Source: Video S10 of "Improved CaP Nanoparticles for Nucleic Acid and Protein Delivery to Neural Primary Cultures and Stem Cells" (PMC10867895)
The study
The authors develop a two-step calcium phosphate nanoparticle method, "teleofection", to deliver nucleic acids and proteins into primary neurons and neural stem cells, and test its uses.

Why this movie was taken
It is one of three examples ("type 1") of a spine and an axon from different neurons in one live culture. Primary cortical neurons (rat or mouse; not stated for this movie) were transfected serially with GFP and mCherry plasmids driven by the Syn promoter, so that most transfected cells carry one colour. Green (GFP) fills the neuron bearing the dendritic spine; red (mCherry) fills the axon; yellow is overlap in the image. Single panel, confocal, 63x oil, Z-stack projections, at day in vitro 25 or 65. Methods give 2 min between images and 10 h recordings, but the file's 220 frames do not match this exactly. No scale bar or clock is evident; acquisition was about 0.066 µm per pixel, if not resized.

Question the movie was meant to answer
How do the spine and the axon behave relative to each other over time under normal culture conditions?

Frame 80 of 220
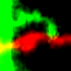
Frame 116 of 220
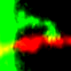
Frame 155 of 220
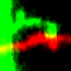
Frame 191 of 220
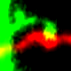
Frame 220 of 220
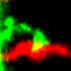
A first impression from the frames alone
The axon gains width opposite the spine head while its neighbouring swelling slims. Seen: the swelling beside the dendrite is the widest part of the axon in frames 1–82 and the stretch under the head is thin. By frames 101–119 this contrast is weaker, and in frames 155–191 the site below the head is as wide as or wider than the slimmed swelling. The broad overlap came first and the deeper sustained overlap came later. Known: boutons can exchange vesicles, mitochondria and cytoplasm along an axon. Inference: a bouton or organelle may be recruited to the contact, perhaps by an adhesion signal from the spine. The fill cannot identify cargo, and saturation or tilt can change apparent width.

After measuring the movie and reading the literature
Axon swelling shifts toward a touching spine
In one recording of one nerve fibre, a swelling shrank while the neighbouring stretch touched by another cell's spine nearly doubled in width; two sister contacts showed no such doubling, and a fibre with no visible partner also shifts its swellings, so attraction by the spine is not shown.

The tests that would show a cause could not be run: 3D volume, a presynaptic marker, and contacted against uncontacted stretches of the same axon. What follows is one axon and one event.

A red axon runs past a green dendrite and beneath a spine. The first reader saw the axon's fat part, beside the dendrite at first, end up under the spine head. That is real. The swelling narrows from 16.3 to 11.8 pixels between frames 1-40 and 155-191, while the stretch under the head widens from 8.8 to 13.6. The reversal holds at five thresholds and the axon beyond the head stays thin. Summed red of both stretches stays within 440-497, so redistribution fits better than local growth, but the match depends on which frames are compared and the display is saturated. Bleed-through, bleaching, duplicated frames and stage jitter do not account for it. Against a clean reading, red not covered by green only returns to its starting width, so part of the gain lies where the two colours overlap.

There are two main steps, near frames 85-95 and 140-147, and one partial re-expansion of the swelling at 165-176 that leaves the head site unchanged. Overlap was broad by frames 41-60, some 40 frames before widening. Contact first, enlargement later is the visible order, once.

Does the spine cause it? The movie cannot say. In si_009, a GFP axon with no labelled partner, swellings slide, split and merge; an unlabelled partner may exist. Neither sister spine-axon movie repeats the gain. After drift correction the contact's share of red falls in si_012 (0.75 to 0.49) and is nearly flat in si_013 (0.23 to 0.28, raw signal 249 to 231), whereas the same measurement doubles here (0.25 to 0.53). After detrending, swelling and head are weakly opposed (r=-0.30, p=0.05).

The paper says only that spine and axon move and change shape often. Figure 3D panel 1 seems to show the end state. Figure 4, which the captions cite, shows blots and reporter assays.

Nearest known work: filled inhibitory axons redistribute presynaptic material over hours (PMC3693093). Neighbouring boutons share vesicles (PMC2908741), and adhesion traps but does not attract presynaptic packets (PMC4049477). What remains new is one two-colour example ending opposite a spine. I judge it ordinary redistribution; trapping by the contact is about one in seven.

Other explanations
1. Contact-dependent trapping (about 14%; 1 of 3 contacts at most). For: overlap precedes widening; head site does not fall when the swelling re-expands at 165-176. Against: after drift correction red at the si_012 contact falls (share of field 0.75 to 0.49 by 181-200) and at si_013 stays flat (249 to 231; share 0.23, peak 0.32, then 0.28) though contacts last. These contacts already existed at frame 1, so they do not test a new contact.
2. Active recruitment by a spine signal (about 3%). Against: in cultured cortical axons neuroligin or SynCAM contact did not attract vesicle or active-zone packets (PMC4049477).
3. Projection, tilt, focus or saturation (about 7%). For: 2D saturated projections; uncovered red width recovers only to its starting value. Against: five thresholds agree; distal width flat; swelling narrows at the same time.
4. Green-to-red bleed-through (about 1%). Against: red 4-12/255 in the saturated head; the lower red border also moves from row 43.5 to 46.4-47.2.
5. An organelle such as a mitochondrion bulging the fill: compatible with any of these, untestable here.

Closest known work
Nearest: PMC3693093 (passages read): GFP-filled inhibitory axons whose boutons appear, disappear and fluctuate in volume over hours, read as redistribution of presynaptic material along the axon, with new boutons emerging where axon and dendrite already touch. Same: fill-based axial redistribution, prior contact. Differs: GABAergic, slice, coarse sampling. Left as new: one two-colour example where the gain sits opposite a visible spine head of another neuron.
PMC4049477 (passages read): adhesion traps but does not attract presynaptic packets in cultured cortical axons; levels fluctuate over minutes to hours. Differs: synaptophysin, not axon width.
PMC2908741 (passages read): vesicles shared between boutons, about 4%/min. Differs: vesicles, not volume.
PMC3197663 (passages read): two-colour live spines and boutons in culture. Differs: spine competition on one bouton.
PMC5792425, PMC3512030, PMC6966497: search abstracts only, not opened.

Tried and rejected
Fixed contact boxes in the sister movies suggested both lose red (314 to 168; 398 to 244); drift correction and a re-placed box keep the loss in si_012 but make si_013 flat, so the si_013 fall is withdrawn as drift. Near-exact conservation (465 vs 464) is withdrawn as a selected pair. Derivative cross-correlation of overlap or green tip with head width: |r| up to about 0.4, no consistent lag. Fast anticorrelation of swelling and head: absent, r=0.01. Two control scripts failed on image format, rerun in a check. Overlap is not used as proof of a synapse. Hours not claimed: 220 frames do not match 10 h at 2 min.

